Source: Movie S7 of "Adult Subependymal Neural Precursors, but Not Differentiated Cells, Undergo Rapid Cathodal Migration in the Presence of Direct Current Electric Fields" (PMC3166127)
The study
The authors grow neurospheres from the periventricular region (subependyma) of adult CD1 mouse brains, plate them on Matrigel-coated glass chambers, and use time-lapse imaging to track cell movement with or without an applied direct current field (250 mV/mm), in undifferentiated precursors and in cells induced to differentiate.

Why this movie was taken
It is the no-field condition for the differentiated cells. Neurospheres were plated for 69–72 h in 1% fetal bovine serum to induce differentiation into mature neural cell types, then imaged with no field applied; the label "No EF" means no electric field. Single panel, transmitted light in grey, no fluorescent marker. The methods give one image per minute, a 5× view and recordings of 2.5–8 h; 1 s of video is 15 min of real time. No clock or scale bar is visible in the first and last frames; the exact duration is not stated.

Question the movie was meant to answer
How do cells cultured in differentiation conditions behave over hours without an applied field: do they move, and if so how far and in what directions?

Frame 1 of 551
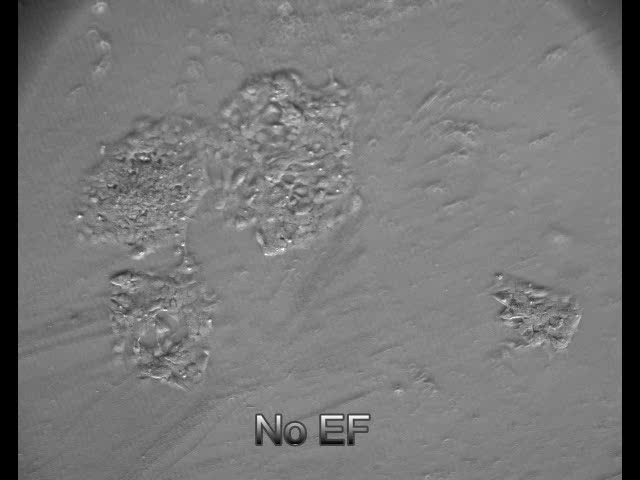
Neurospheres grown from the adult mouse subependyma are clonal or aggregated balls of neural stem cells and their progeny. On laminin-rich Matrigel they attach through integrins and spread. In serum, after loss of growth-factor drive, such cells are known to leave the cycle and become mostly astrocytes, with some neurons and oligodendrocytes. Undifferentiated precursors are typically motile, whereas maturing glia build broad adhesions and cell-cell contacts that should hold them in place. With no field imposing a direction, this recording tests how much movement differentiated cells generate by themselves.

After about three days in serum, the spheres have already collapsed into flattened, crowded islands: three lie close together and a smaller one sits apart. Cells within them overlap, so relief contrast shows packed bodies and ridges rather than separate outlines, and fate cannot be assigned without markers. A thin strand runs between two of the neighbouring islands, probably a cell process or a taut cell margin under tension. Few distinct cells occupy the open matrix close to the islands, suggesting that dispersal has been limited or that outlying cells are too thin to resolve; the faint oblique streaks there may be matrix texture or very flat cells. Motion cannot be judged yet.

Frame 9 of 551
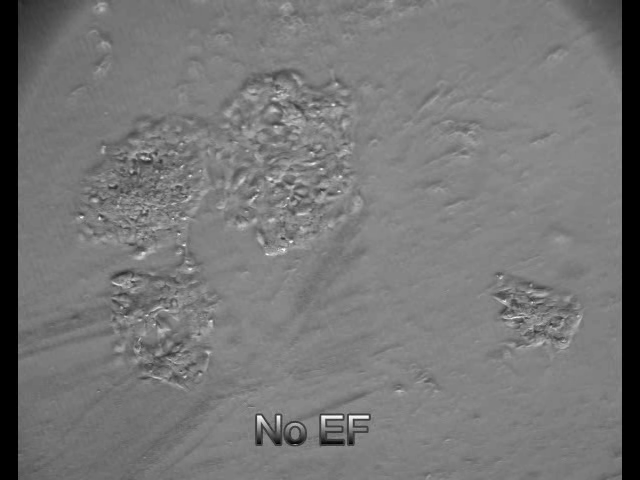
The differentiated islands hold their positions over these first few minutes. All four keep their outlines, no cell leaves an edge, and the thin strand between the two neighbouring islands neither breaks nor visibly shortens. Slight changes in relief among the packed bodies could come from membrane ruffling or small shape changes, but they are no larger than the flicker between images, so they cannot be counted as movement.

The interval is too short to show that the cells are immobile. Even undifferentiated adult subependymal precursors, without a field, show a net displacement of only about 0.2 µm per minute, with winding paths (PMC4413998), so about five minutes would carry one roughly a micrometre from its start. The result rules out rapid collective spreading or retraction, and fits cells held by matrix adhesions and contacts with neighbours. Slow crawling and process extension remain open.

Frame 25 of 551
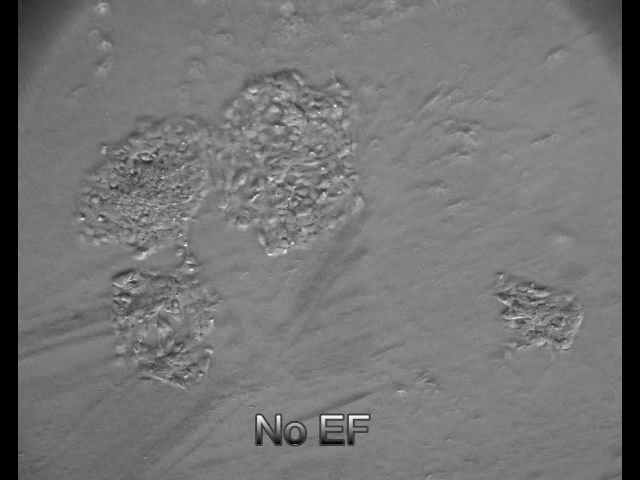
The differentiated cells still generate no visible net movement. The four islands keep their borders, the strand between the two neighbouring islands stays intact, and the small raised bodies on the open matrix hold their places relative to the islands. The islands and the matrix marks do shift together, by less than 2% of the isolated island's width, which is the chamber settling and not migration. Cell bodies in the largest island look more rounded and distinct now, but relief sharpens in the other islands too with no shift in their edges, so a small focus or image-quality change explains this better than the cells rounding up together.

This adds only about 10 minutes, making fast, sustained crawling by the visible edge cells less likely. Strong matrix adhesion and cell-cell contacts, probably with weak front-rear polarity, could hold them here. Balanced protrusion and retraction could give the same result, and movements within the crowded islands or by very thin cells could go unseen.

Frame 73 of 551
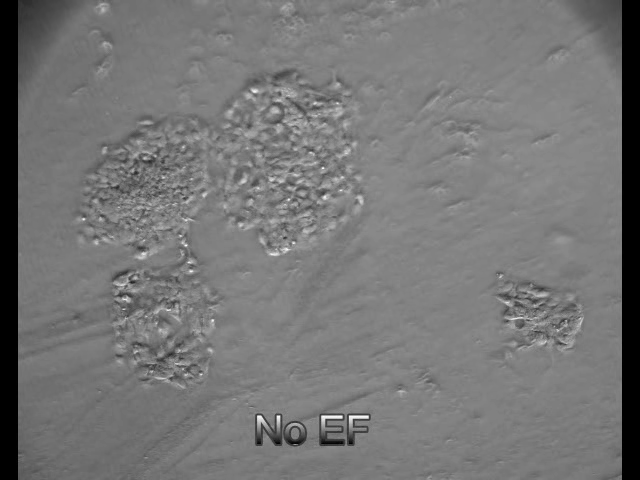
The differentiated cells stay in place as groups while the cells inside them shift slightly, so activity here seems to be local remodelling rather than migration. The islands keep their borders and spacing, no cell leaves for the open matrix, and the strand still links its two islands. The clearest change is in the isolated island, where a dark, rounded compartment near the edge facing the other islands enlarges by about a fifth and takes on a sharp round outline. It could be a vacuole filling or a space opening between cells. Within the largest island the packed bodies change outline and arrangement, and one large rounded body near its upper edge stays put while becoming clearer. It could be a rounded cell, a swollen vacuole or a cell lying above the layer, and it shows no division.

Actin and myosin probably keep reshaping these cells while adhesions and neighbours cancel net displacement. The relief inside all four islands changes more than that of the inert marks on the matrix, so this remodelling is not just an imaging effect. With about half an hour added, sustained fast crawling by visible edge cells is now less likely still.

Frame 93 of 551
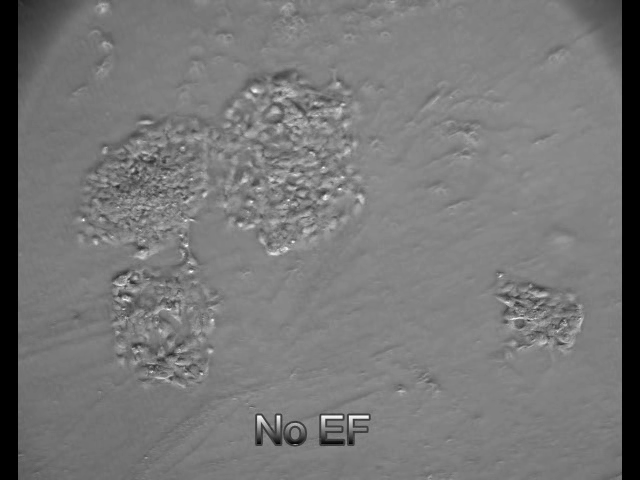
The differentiated cells remain anchored, with no net movement visible over this further stretch of about 12 minutes. The islands keep their borders and spacing, and no cell crosses into the gaps. The strand joining the two neighbouring islands keeps its curve and attachments, so the forces at its ends are probably close to balanced, though a passive, well-adhered process would look the same. Small changes in relief among the packed bodies are too slight to separate from flicker, so they add no support for the remodelling suggested earlier.

The large rounded body in the largest island stays in place without splitting, so there is still no sign of division.

The oblique streaks on the matrix fade further while the relief of the islands stays as sharp as before, so a general focus drift explains this poorly. A thin film or the gel surface relaxing is more likely, and cell traction is a weak explanation, because the island edges do not move with the streaks.

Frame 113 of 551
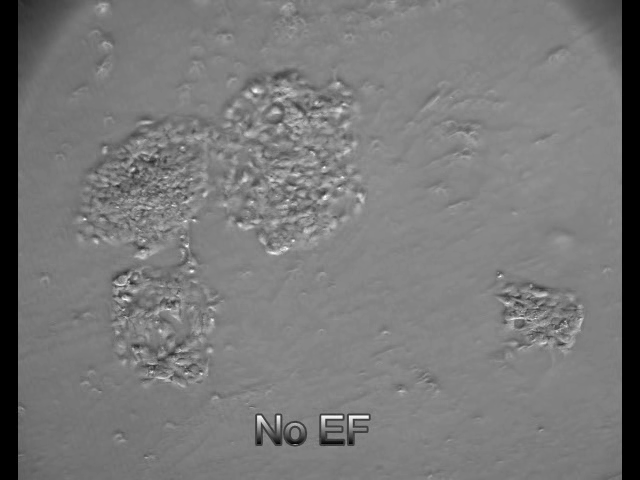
The differentiated cells still hold their ground: all four islands keep their edges and spacing over about another 12 minutes, and the strand keeps its curve and both attachments. No cell body can be followed out of an island, so adhesion and neighbour contacts probably still outweigh any protrusive force at the rims.

Small dome-like bodies become visible on the open matrix, beside and below the lower island and at scattered sites far from any island. They arise in place as faint spots late in the interval, without paths leading from the islands, so outward migration does not explain them. The matrix streaks fade just before they appear. The islands, and a similar body that was there already, stay equally sharp, so a change of focus is unlikely to have revealed them. They are more probably droplets or deposits forming as a surface film breaks up, or blisters in the gel, than cells. Thin, flat cells rounding up at so many separate sites at once is a weaker possibility.

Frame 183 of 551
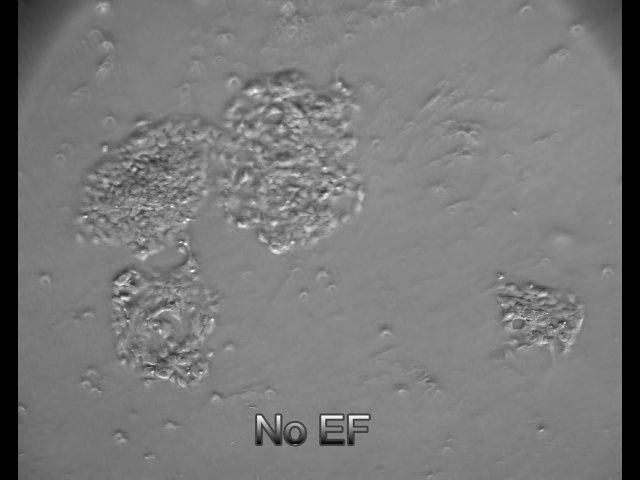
The differentiated cells still do not migrate: over about another 42 minutes, no cell can be followed out of an island, and the borders and spacing of all four persist. Nearly two hours have now passed, long enough for an undifferentiated precursor without a field to be carried some 20 µm from its start (PMC4413998), so the edge cells' adhesions and neighbour contacts probably hold.

Activity remains local. Along the strand between the neighbouring islands, the beads shift: one slides toward the lower island until it meets the next, and the beaded arc below becomes a smooth, concave margin. The upper part of the strand, along the edge of its island, becomes harder to resolve, but the narrow neck still reaches the lower island. Material may be moving along the process, or its membrane may be drawing up under tension. In the largest island, the rounded body becomes only slightly shallower, keeps its outline and does not divide. In the isolated island, the rounded dark compartment remains sharply outlined and the pointed wedge above it becomes blunter.

The bodies on the matrix grow broader and stronger in place and then stop changing, while fine relief in the islands stays almost constant, so focus drift explains neither well.

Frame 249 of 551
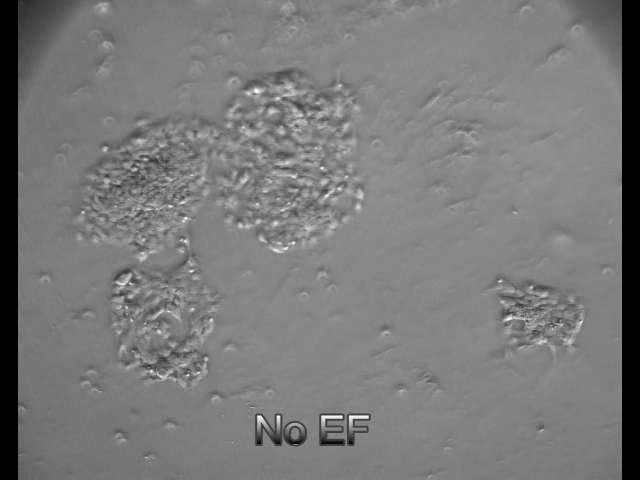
The differentiated cells remain anchored as groups while individual cells keep adjusting their shape. Over about another 40 minutes, the four islands keep their positions and spacing, and no cell can be followed onto the open matrix. This makes slow directional migration by the visible edge cells less likely too, though thin cells could still escape notice.

The clearest remodelling is in the isolated island. The rounded, vacuole-like compartment enlarges slightly while becoming paler and losing its crisp outline, so it is flattening or clearing and not shrinking. At the corner facing the other islands, a short pointed process becomes more distinct, and bright cell material shifts along the island's edge toward its base. The corner cell is probably extending or tensing a protrusion and feeding some of its body toward it. A round profile near the bottom of the lower island also disappears. Cells respreading could explain these changes, but a small change in height would look similar.

The neck of the strand still joins its two islands, although its lower beads have been drawn toward the upper island and its upper part remains faint. It is therefore a living, reshaping link and not a fixed tether.

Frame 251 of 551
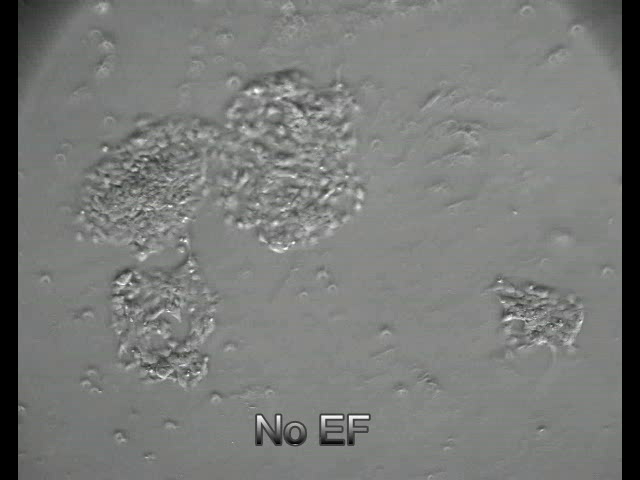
The differentiated cells show no change over about a minute. All four islands keep their borders and contacts, the strand still joins its two islands with the same curve, and the pointed process on the isolated island neither lengthens nor withdraws. Fine relief alters in the cells and the bare matrix alike, in a single step, so it reflects image encoding rather than cells flattening or losing adhesion.

The stillness says little about migration, because even a cell crawling at typical precursor speeds would move only a micrometre or two in this time. It does show that the strand and the process are stable from minute to minute, as expected of structures held by adhesions at both ends or along their length, although slow growth or retraction would also go unseen.

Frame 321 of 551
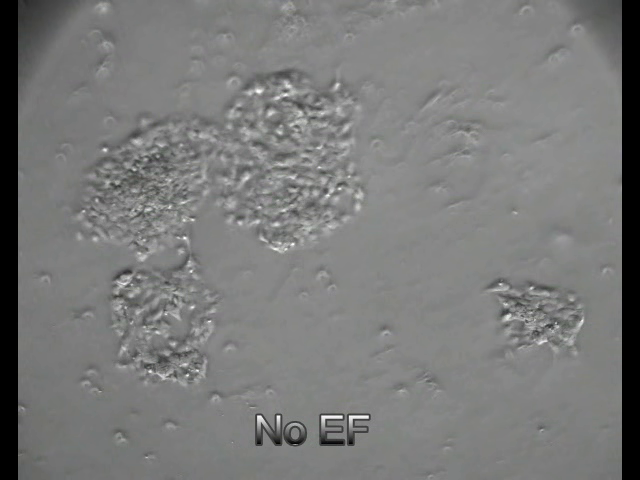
The differentiated cells continue to reshape at their margins without migrating. Over about another 42 minutes, the clearest activity is again in the isolated island. The process at the corner facing the other islands thickens and becomes better defined, while its outermost tip advances very little. Bright material from the edge cell moves into its base and takes in a small body that had lain just off the corner. The edge cell is probably filling an actin-driven protrusion with part of its contents, without leaving the island. A flat process lifting or tensing into clearer relief could look similar. The rounded compartment inside the same island fades further.

In the lower island, a cell bordering the central gap takes on a more angular outline, and the cells along the bottom edge appear more tightly packed. Both would fit local contraction or respreading within the group, although part of this may be softer image detail.

The strand's neck still reaches both islands, and no cell can be followed onto the open matrix. Protrusion therefore continues, but adhesion and neighbour contacts probably prevent it from becoming travel.

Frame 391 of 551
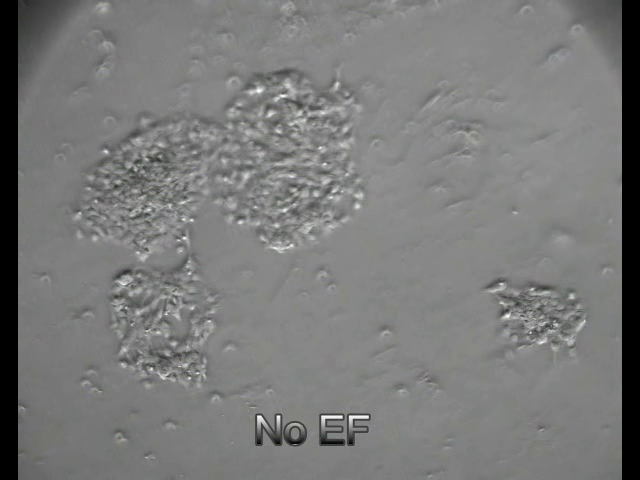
The differentiated cells keep remodelling their edges without travelling. Over about another 42 minutes, the isolated island again shows this best. The process at its corner facing the other islands stops advancing and becomes more compact and knob-like, while its tip stays in nearly the same place. At the lower edge, one thin process that had been there for some time acquires a rounder base, and beside it a small knob stands clear of the island on a narrow connection. The rounded compartment is now barely visible. Protrusions on different sides change independently, which suggests that these cells have no shared, lasting front. Actin-driven extension is probably countered by contraction and adhesion, although a small change in height could mimic part of this.

In the largest island, the packed bodies change their fine relief within a stable border, which fits small shape changes or jostling but does not show cells exchanging places. The strand still spans the gap, nearly four hours into the recording, but its neck becomes fainter and thinner, as if it were being drawn out or emptied. No cell can be followed away from an island.

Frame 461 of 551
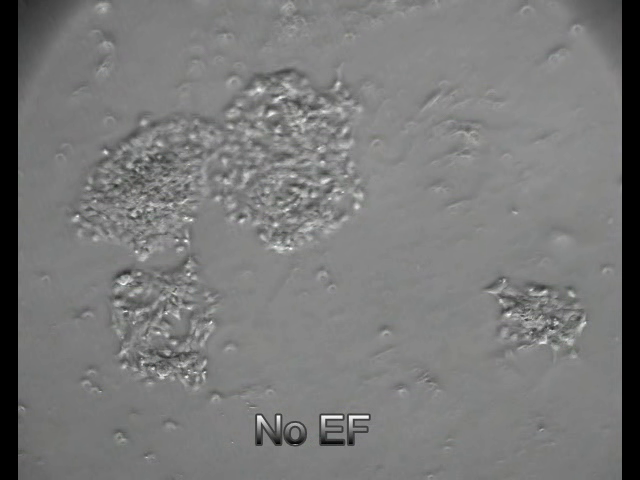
The differentiated cells still confine their activity to local reshaping, and the isolated island shows that its protrusions can change form without carrying cells forward. Over about another 42 minutes, the knob at its corner facing the other islands flattens into a more angular, triangular process, with the small body now at the end of a thin line beside it. Its tip stays in almost the same place, and its base stays joined to the island, so the edge cell is probably alternating between contraction and respreading around a persistent adhesion, although a tilt of the process could look similar. At the lower edge, the thin process persists and the small knob moves a little farther out without pulling a cell onto the matrix.

In the lower island, some cells bordering the central gap look more elongated, and a dark cleft becomes continuous above the band of cells along the bottom, which fits contraction within the group. The strand's neck thins until it can barely be told from bare matrix, while the beads and the pointed corner on either side stay clear, so the link is probably parting or withdrawing. The two upper islands show only small relief changes within stable borders. No cell can be followed away from an island, so these movements still produce no visible net travel in any direction.

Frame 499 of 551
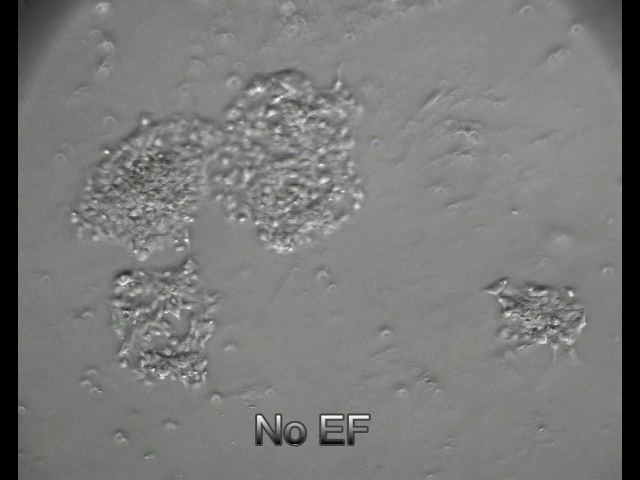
The differentiated cells continue to remodel without travelling. Over about another 23 minutes, the link between the two neighbouring islands opens: the strand's neck fades into the background, leaving a blunt tail on the upper island and a pointed corner on the lower one. The process has probably broken or retracted, or has become too thin to resolve. Neither island moves apart when this happens, so the strand was not holding them in place.

The isolated island's lower edge is also active. The thin process there stands out more clearly against the matrix, while the small knob beside it draws back slightly toward the island, so protrusion and withdrawal occur side by side. The angular process at the corner facing the other islands keeps its position, which supports a stable adhesion there.

On the upper rim of the island above the strand, a small rounded body becomes more prominent but stays attached, so it could be a cell rounding up or a bleb and is not an emigrant. Packed bodies in the largest island show only slight relief changes. No cell can be followed onto the matrix, so local contraction and protrusion still add up to no visible net migration.

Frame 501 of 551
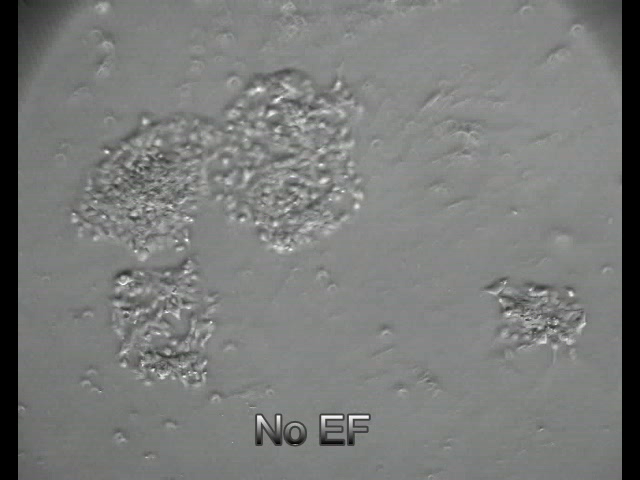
The differentiated cells do not visibly change over about a minute. The four islands keep their borders and spacing, the gap where the strand had run stays open, and the isolated island's angular corner process holds its tip and base. The two thin processes at that island's lower edge look fainter, but fine relief softens in all the cells in a single step, so this is image encoding and not the processes retracting.

Because the visibility of such thin processes depends this much on image quality, their sharpening in the last note is weaker evidence for active extension than it seemed. The open gap is safer, because the neck faded gradually well before this step. The steady corner process still fits an adhesion that holds from minute to minute, but the interval is too short to add to the case against slow migration.

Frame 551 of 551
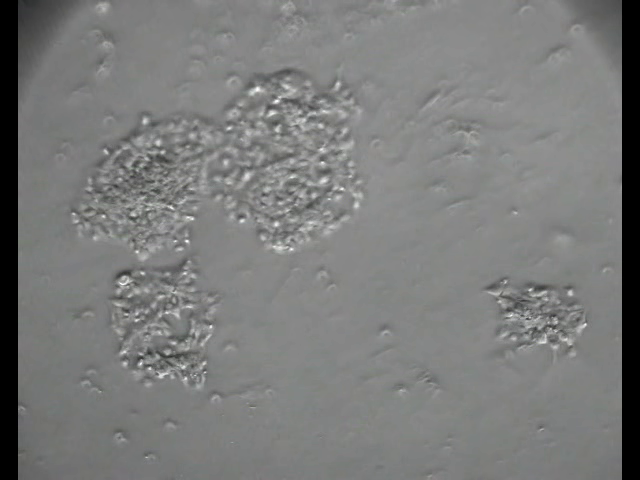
The differentiated cells end the recording as they began: anchored in four islands, reshaping locally without visible net travel. The clearest change over the last half hour is at the lower island's bottom corner, on the side facing the open matrix, where a blunt lobe gradually tapers while staying joined to its neighbours. That cell is probably contracting or drawing out around a fixed adhesion. The isolated island's corner process becomes slimmer, but its tip hardly moves, and the thin processes at its lower edge pull no cell outward. The lower island's upper corner still points toward its neighbour across the open gap, and the remaining lower part of the link is lost too.

The recording spans about 5.5 hours. Over its second half, features inside the islands end typically only about 2–3% of the isolated island's width from where they started, with no direction shared between islands. This fits related cultures, in which differentiated cells without a field averaged a net 0.06 µm per minute against 0.20 for undifferentiated precursors (PMC4413998). Adhesion and cell contacts probably keep protrusion from becoming migration, though movement by very thin or buried cells could be missed.

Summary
Adult subependymal precursors in serum are known to mature mostly into astrocytes, with some neurons and oligodendrocytes. Such cells typically hold to matrix and neighbours by integrin adhesions and cell-cell contacts. Here, flattened multicellular islands kept their places while individual cells changed shape.

Every five frames carry three new images, so at one image per minute the 551 frames span about 5.5 h, within the stated range. During the first hour (frames 1–93), borders and spacing held, and a rounded, vacuole-like compartment filled out in the isolated island; it later paled and was nearly gone by about 4 h (391). Just after 1 h (105–141), small bodies formed in place on the matrix while the islands stayed equally sharp. They are probably droplets, deposits or gel blisters, not emigrant cells. From about 2.5 to 4.6 h (249–461), the isolated island's corner process filled out, became knob-like and then triangular, with little advance of its tip. The strand between two neighbouring islands thinned from about 3 h and could not be followed across the gap after about 5 h (490–499). Late on (501–551), the lower island's bottom corner tapered. Actin-driven protrusion and contraction probably continued, while adhesion probably kept them from becoming travel. No division was identified.

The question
Without a field, the differentiated cells remodelled locally but showed no visible net migration and no preferred direction. From about 2.5 to 5 h (252–501), features within the islands were typically displaced by only 2–3 pixels, about 2–3% of the isolated island's width, and the mean displacements pointed different ways in different islands. The same tracking in the paper's no-field movie of undifferentiated precursors (Movie S2) gave about 8 pixels, and up to nearly 40, over an equal time. The two upper islands did not spread; the isolated one gained roughly a tenth in area, partly through its processes. In related cultures without stimulation, differentiated cells averaged a net 0.06 µm/min and undifferentiated ones 0.20 µm/min (PMC4413998).

The movie answers the question partly: clearly for islands and visible edge cells, but not for thin or buried cells. Without a scale bar, I cannot give distances in micrometres. It also cannot show whether a field would move these cells, or whether differentiation caused their immobility.

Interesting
1. The isolated island's corner process pointed toward the other islands and took in a small body that had lain off the corner since frame 1. It could be an anchored protrusion, or a response to that body, matrix tension or secreted cues. Its persistence is fairly certain, its guidance a guess. Test with actin and paxillin reporters, myosin inhibition and islands placed at varied spacing.

2. The link between two islands thinned gradually and was lost between about 4.6 and 5 h (461–499), while the structures on either side stayed clear. A glial or neuronal process may have broken or retracted under tension, although the islands did not move apart. Confidence in thinning is good; a residual thread below resolution is possible. Test with membrane labelling, z-stacks, laser cutting and GFAP/βIII-tubulin staining.

3. Packed bodies in the largest island look rounder and more separate by frame 551. Contacts may be loosening, or cells may be stressed or maturing. Confidence is low because image encoding changed partway through and softened fine detail. Test with N-cadherin imaging and viability and caspase reporters under focus lock.

